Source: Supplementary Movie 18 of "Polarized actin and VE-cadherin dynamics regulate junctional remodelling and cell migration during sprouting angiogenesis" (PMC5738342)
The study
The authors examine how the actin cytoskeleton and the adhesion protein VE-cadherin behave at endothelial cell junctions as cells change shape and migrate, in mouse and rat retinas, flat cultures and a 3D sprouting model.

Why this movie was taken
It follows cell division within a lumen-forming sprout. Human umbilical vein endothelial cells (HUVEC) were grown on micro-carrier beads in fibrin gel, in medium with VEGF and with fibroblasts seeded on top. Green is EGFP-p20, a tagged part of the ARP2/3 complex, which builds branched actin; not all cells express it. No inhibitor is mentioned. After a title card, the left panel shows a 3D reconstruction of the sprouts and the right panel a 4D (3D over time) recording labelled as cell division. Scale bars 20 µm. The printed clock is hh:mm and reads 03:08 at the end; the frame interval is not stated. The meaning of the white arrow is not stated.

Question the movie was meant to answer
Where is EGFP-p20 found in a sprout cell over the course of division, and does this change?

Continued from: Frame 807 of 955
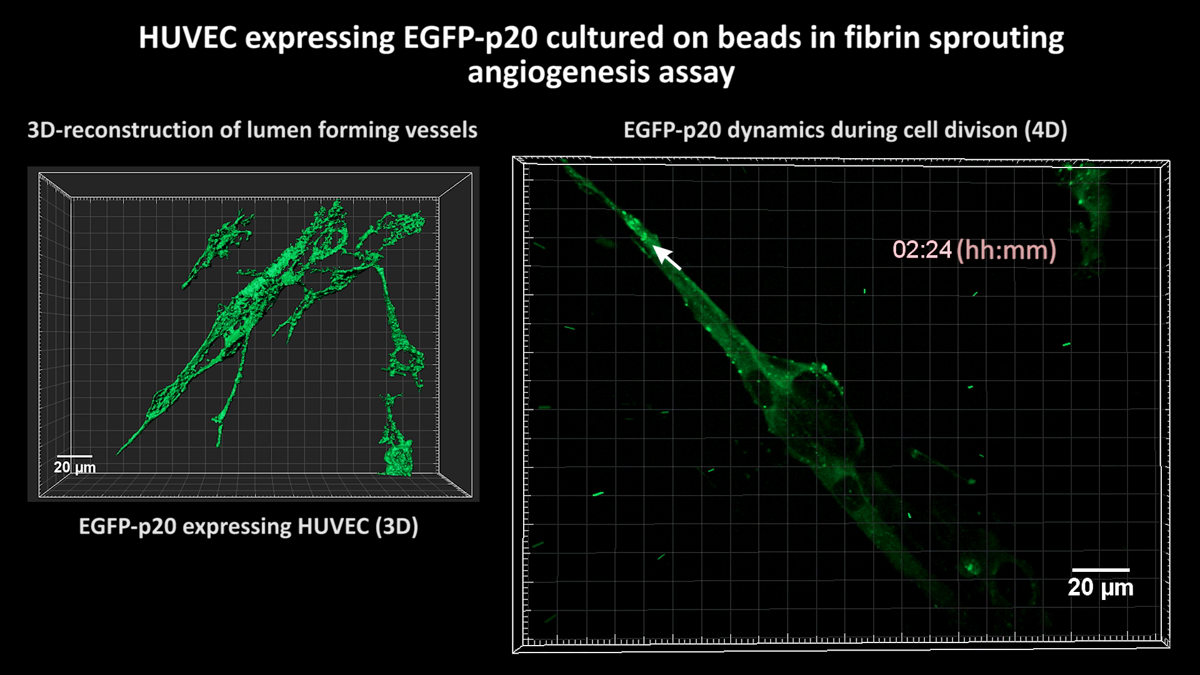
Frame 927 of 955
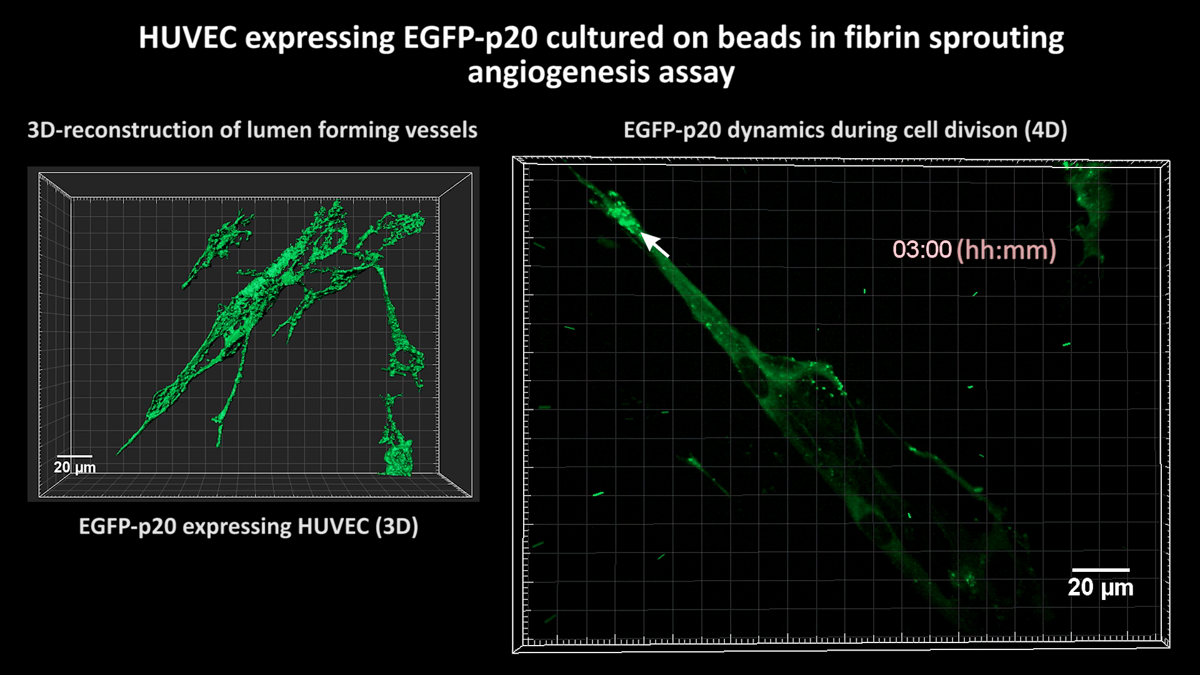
The second daughter's respreading front, or an overlapping neighbour's, becomes the main site of EGFP-p20 enrichment. The punctate leading edge near the end of the long process advances roughly 12 µm and grows into a wider, denser cluster, with the arrow following. ARP2/3-driven lamellipodia or ruffles gripping fibrin would produce this, although clustered vesicles would also be punctate. The daughters' interface does not rebuild its earlier enrichment, so the complex is now concentrated at a probable migrating edge instead of the new contact; whether the same molecules moved cannot be seen. The nuclei, where traceable, continue to drift apart. The second cell's edge clusters persist, so enrichment is not unique to daughters.

The space beside the second cell elongates and its rim becomes patchy, but faint reporter still spans it. A lumen with a thinning wall or a flattened cell sheet remain possible. The outer strand thickens, and from about 02:48 a fine thread extends from its near end toward the second cell's blunt edge. On the opposite side of the sprout, a fine process is faint at first, clear by about 02:30 and bright-tipped from about 02:42, probably a probing protrusion of a dimly labelled cell.

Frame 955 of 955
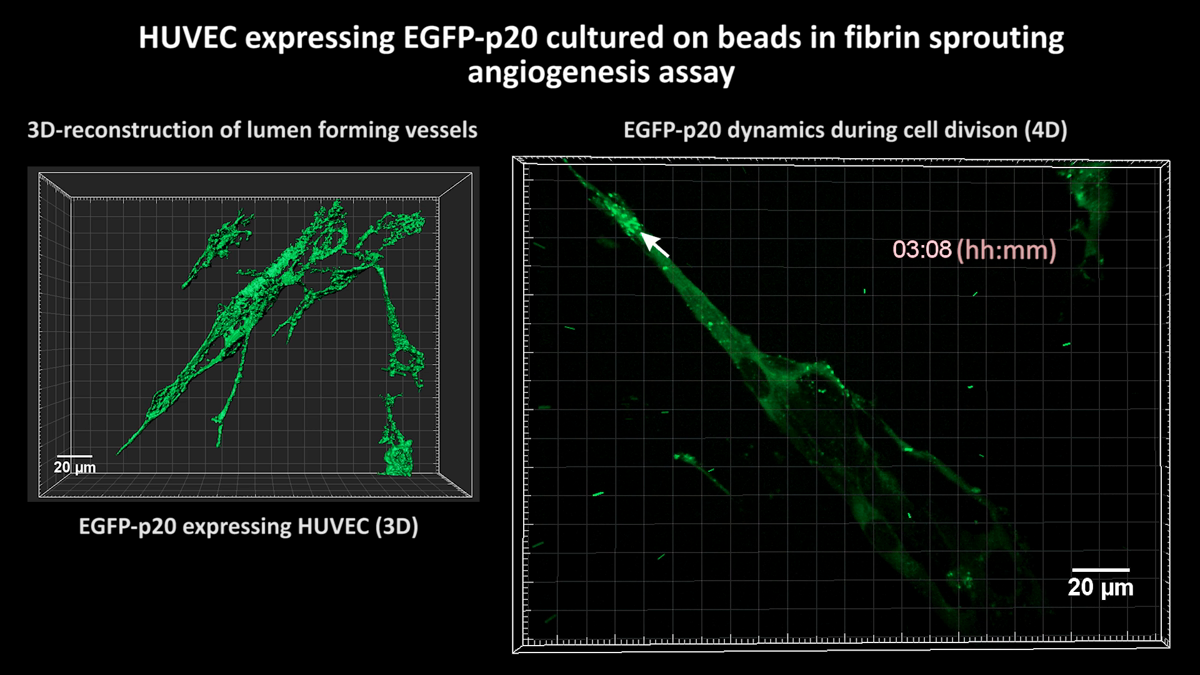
Cells around the labelled space seem to be making contact, while the daughters stay in their respread state. From both sides the gap closes: the second cell's EGFP-p20-rich edge pushes out a lobe of roughly 7 µm, and the fine thread already reaching from the outer strand thickens and brightens toward it. By 03:08 only a faint line separates or joins the two. Extension of an ARP2/3-rich protrusion toward a neighbour would look like this, and it could begin a junction or complete a tube wall; without VE-cadherin or a lumen marker, neither is established. On the opposite side of the sprout, the separate probing process advances about 4-5 µm, and its bright tip broadens and bends, consistent with ARP2/3-supported exploration.

The cluster near the end of the long process persists without clear further advance, and the daughters' interface stays unenriched. Over division, then, EGFP-p20 goes from diffuse with puncta, to mostly smooth in mitosis, to transiently concentrated at the new interface, then to probable daughter fronts. That sequence suits separating first and respreading afterwards, but it comes from one division and reports localisation, not ARP2/3 activity.

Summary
Endothelial cells build a sprout by pushing processes into fibrin while holding on to neighbours, and some must divide without breaking it. ARP2/3 builds branched actin for protrusions, while other machinery probably cleaves the cell. At 00:00 to 00:36 the marked cell is stretched along the sprout, with EGFP-p20 diffuse, punctate and largely excluded from the nucleus, and it begins to draw in its arms. The nucleus fills with reporter between 00:45 and 00:48, so its envelope has broken down. A probable metaphase plate is clear at 01:00, anaphase at 01:06 and a deep cleft at 01:09. From 01:12 EGFP-p20 gathers at the new daughter interface, stays strong to about 02:00, halves by about 02:09 and is weak by 02:24. The daughters stay in contact while their nuclei move apart. Puncta mark probable respreading fronts, first beyond the daughter away from the long process (01:30 to 01:48), then near the end of that process (from about 02:09), where a dense cluster persists to 03:08. The reconstruction, probably of the same sprout, shows branching cells at several depths but no traceable closed lumen.

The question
EGFP-p20 does change location over division, and the movie answers the question partly. It is diffuse with puncta before division (frames 77 to 477) and mostly smooth, with its puncta signal less than halved and no clear cortical enrichment, in mitosis (frames 487 to 557), while a neighbour's clusters keep their strength. It is then concentrated at the daughters' interface (about frames 567 to 750) and later near probable outer fronts (about frames 610 to 955). The order is fairly clear. The structures are less so: interface puncta could be vesicles near the intercellular bridge, and the later front may belong to an overlapping neighbour, although that part of the process withdrew in mitosis and advanced again afterwards. There is one division, no junction, membrane or actin marker, and no inhibitor here. In a companion sprout recording, EGFP-p20 puncta persist after the ARP2/3 inhibitor CK666, so localisation is shown but ARP2/3 activity and need are not.

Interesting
The cell divides without becoming a sphere: it rounds only partly, its arms thinning to threads, and its chromosomes separate along the sprout axis. In zebrafish sprouts, stalk cells also cleave across the long axis, but tip cells can round fully (PMC4610218). Staying tethered may preserve anchorage and orient the spindle, so that division lengthens the sprout. I am fairly sure of the axis but not of the cause. Many divisions with labelled chromosomes and membrane, plus laser cutting of the long process, would test it.

Enrichment fades at the interface as it builds near the outer end. The two sites might compete for a limited ARP2/3 pool, or simply be regulated in sequence. The order is moderately certain, competition a guess. Photoconverting p20 at the interface and blocking ARP2/3 briefly after cleavage would separate these ideas.

A space beside the second cell enlarges, yet faint EGFP-p20 spans it, so thin cytoplasm probably covers it. By 03:08 that cell's EGFP-p20-rich edge pushes out and nearly meets an outer strand. This could be a tube wall closing around a lumen, but my confidence is low. VE-cadherin and apical markers, a membrane label in every cell and dye injected into the space would show whether it is lumen.

